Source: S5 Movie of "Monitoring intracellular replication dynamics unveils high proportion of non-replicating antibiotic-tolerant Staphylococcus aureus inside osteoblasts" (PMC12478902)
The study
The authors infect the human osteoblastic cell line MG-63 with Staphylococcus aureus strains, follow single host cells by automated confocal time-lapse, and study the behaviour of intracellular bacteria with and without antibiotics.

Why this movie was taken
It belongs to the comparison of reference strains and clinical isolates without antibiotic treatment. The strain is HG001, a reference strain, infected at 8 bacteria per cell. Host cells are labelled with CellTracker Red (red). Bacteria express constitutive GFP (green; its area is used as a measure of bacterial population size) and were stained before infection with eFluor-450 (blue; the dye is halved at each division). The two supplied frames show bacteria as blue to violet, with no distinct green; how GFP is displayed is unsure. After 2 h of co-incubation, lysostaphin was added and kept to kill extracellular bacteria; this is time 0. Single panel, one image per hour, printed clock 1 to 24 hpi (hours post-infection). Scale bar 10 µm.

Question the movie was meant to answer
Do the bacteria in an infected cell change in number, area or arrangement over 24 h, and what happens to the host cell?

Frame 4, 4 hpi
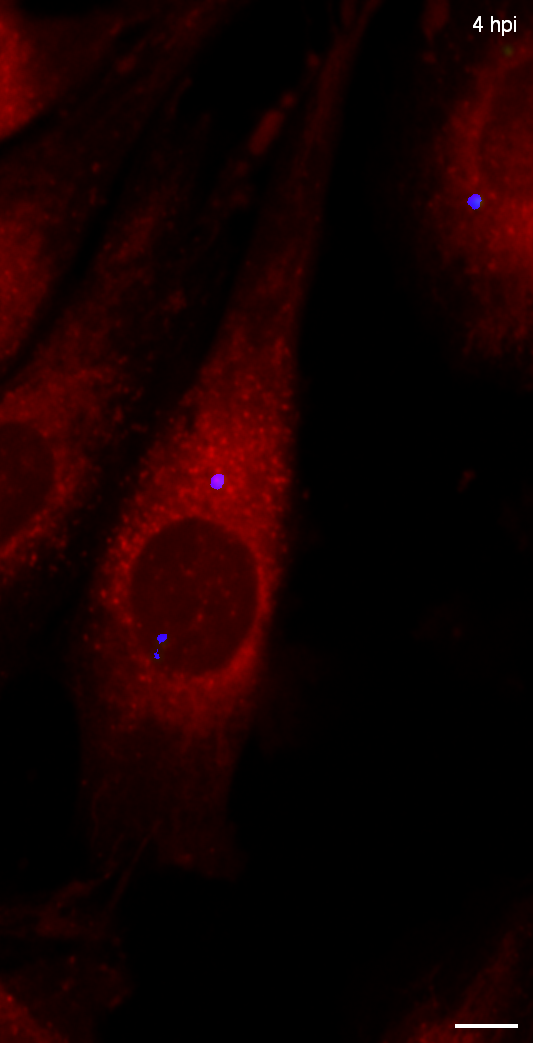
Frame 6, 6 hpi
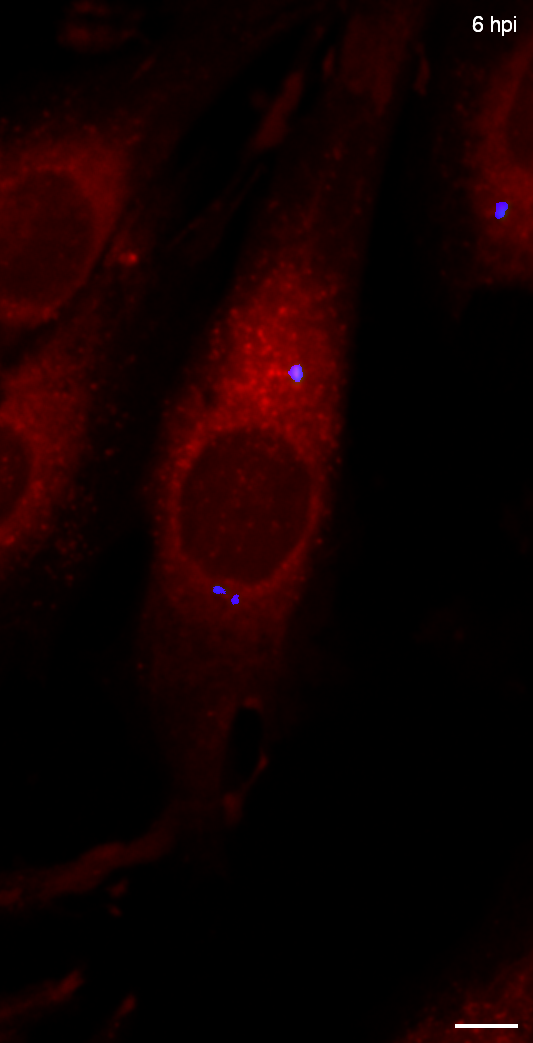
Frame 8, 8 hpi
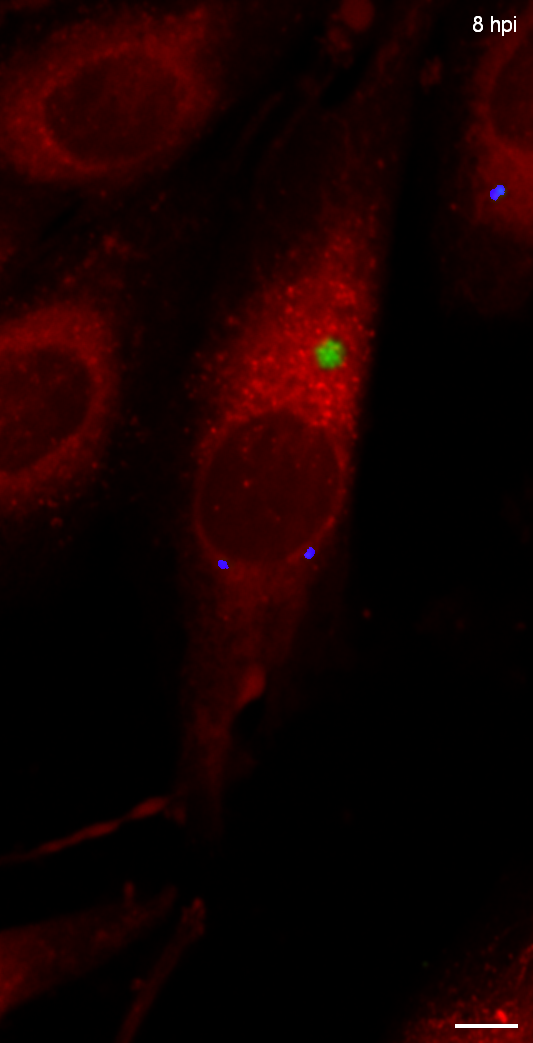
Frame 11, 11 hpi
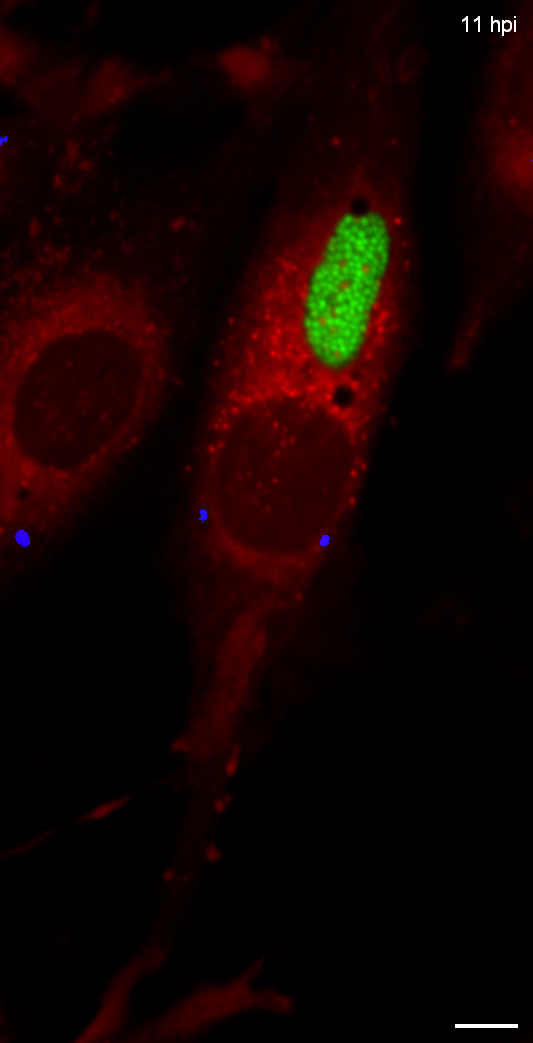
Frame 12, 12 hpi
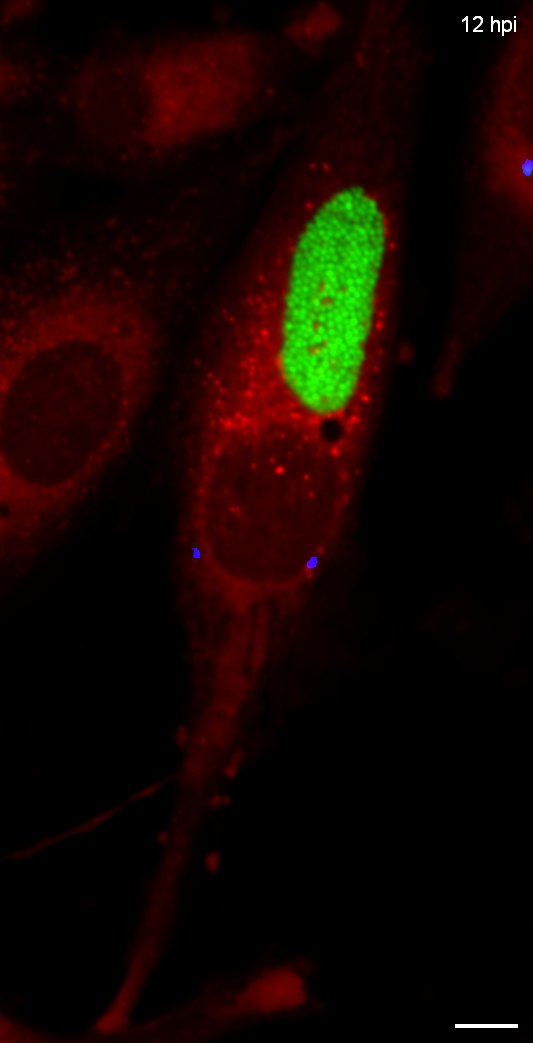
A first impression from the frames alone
One focus switches to explosive growth while two foci in the same cytoplasm stay non-growing. Seen: after about 5 h without growth, one focus gains GFP, loses dye and becomes a colony by 8 hpi. Two other foci stay small and eFluor-450-positive until the host is lost. They share one host, so whole-cell permissiveness cannot explain the split. Inference: escape, compartment chemistry or a bistable bacterial state decides it. The non-growers could also be dead. The growing focus sits in granular cytoplasm, while the others hug the nucleus, so position may matter.

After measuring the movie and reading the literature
One bacterial spot grows while neighbours stay idle
Inside one bone cell a single spot of Staphylococcus began doubling about every hour after some five quiet hours, while two smaller spots in the same cell never grew; the source paper already reports this mixture and, for another strain, counts it in more than half of the cells with fast-growing bacteria.

What the claim about cause would need, a viability, membrane or escape marker, is absent from these movies. What follows is therefore a confirmed observation with an untested cause.

The infected bone cell holds bacteria with two fates. One spot ahead of the nucleus stays quiet for about five hours, brightens in GFP at 6 hpi, loses its dye at 7-8 hpi and then doubles in area about hourly until the host is lost between 12 and 13 hpi. Two smaller spots in the same cell keep dye and never gain lasting GFP, while the same measurement gives their neighbour about 700-fold. Blue is clipped to an almost on/off display, so a single division of the quiet spots cannot be excluded.

The first reader's picture needs three corrections. The quiet pair lay over the nucleus at 1-4 hpi before reaching its rear edge and separating (identity inferred). Another spot, as bright as the grower, disappeared after 2 hpi. And the foci were unequal at the start, partly through focus.

The split is seen in 4 of 4 hosts where it could be tested: this one, S3, S4 and S7. These are selected examples, and S2 and S6 offer no comparison. In S7 grower and non-grower both touch the nuclear edge, against nuclear position. In S4 the non-growing cluster is as large as the largest dye-positive growing part, against cluster size.

That whole-cell permissiveness cannot by itself explain the split is a sound inference for these hosts. Different compartments or escape timing is the favoured cause: the paper's electron microscopy puts about 79% of small-cluster events at 24 h in vacuoles, and others link uptake route to escape and replication. Neither compares growers with non-growers in one cell. Dead or failing bacteria remain possible here.

The source paper already reports the phenomenon: 63.71% of fast-replicating SH1000 hosts also carried dye-retaining non-replicators, shown in Fig 1F-G. This very cell is Fig 2E-F, used for colony shape. S5 Fig classifies whole host cells, which hides the split; onset and duration are typical for HG001. Related fates are known in endothelial cells and macrophages, and coexistence in one host in Salmonella.

What is left is whether early GFP brightness marks the grower. It fits three hosts and is mixed in S3, and earlier division, focus and a lost bright spot count against it. This is a true observation, already published, with an open cause.

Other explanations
1. Non-growers dead or failing: for, dim GFP that is lower after 5 hpi; against, steady dye area and GFP to 12 hpi. The paper's regrowth on agar is population-level and mainly after rifampicin. No viability test here. About 25% for these two foci.
2. Extracellular on the top surface: for, weak blurred GFP over the nucleus at 1-4 hpi, then movement to the rear edge; against, lysostaphin present and the foci stay until the host is lost. No z-stack. About 10%.
3. Larger starting cluster: for, 194 against 64 and 45 px in the main movie; against, in S4 the non-grower has 157 px of dye at 1 hpi, as large as the largest dye-positive part (158 px) of the growing group, in S7 the two are similar (91 and 114 px), and the bright focus at (144,676) was lost without visible growth. About 10%.
4. Position by the nucleus: in S7 both hug the nuclear edge at 10-12 hpi; in S3 the non-growers are in or beside granular cytoplasm; in S4 the non-grower sits beside the growers. About 5%.
5. Display artefact: blue is clipped, but GFP growth is independent. Under 3%.
6. Pre-set bacterial state (agr, metabolism): not testable; overlaps with the compartment account.

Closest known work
Nearest: PMC12478902 (opened), same experiment and phenomenon, counted; left over: it does not, in what was read, score individual foci or what separates growers from non-growers.
PMC13600698 (passages read): fate set per bacterium by rapid or slow uptake and escape timing; HeLa and endothelial cells, population readouts.
PMC5515828 (passages read): S. aureus time-lapse in endothelial cells, proliferating and non-replicating fates, between host cells.
PMC6299164 (passages read): GFP plus eFluor-670 in macrophages separates replicated from unreplicated cocci, endpoint.
PMC12333996 (passages read): a subset proliferates in macrophage phagolysosomes.
PMC7198484 (passages read): fluorescence dilution, non-growing intracellular subpopulation under antibiotics.
PMC5632677 (passages read): review, Salmonella cytosolic and vacuolar lifestyles coexist in one host.
PMC9684519 (searched inside, no match).

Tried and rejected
Nuclear position: contradicted by S7. Starting cluster size: contradicted by S4 and weak in S7. Early brightness as a clean marker: mixed in S3, and a bright focus was lost without visible growth in the main movie. Counting dye halvings: impossible, blue is clipped. Display artefact: rejected, GFP growth is independent of blue and the split recurs. Five searches, which match titles and abstracts only, gave no same-cell split in S. aureus outside the source paper; that is not proof of absence.

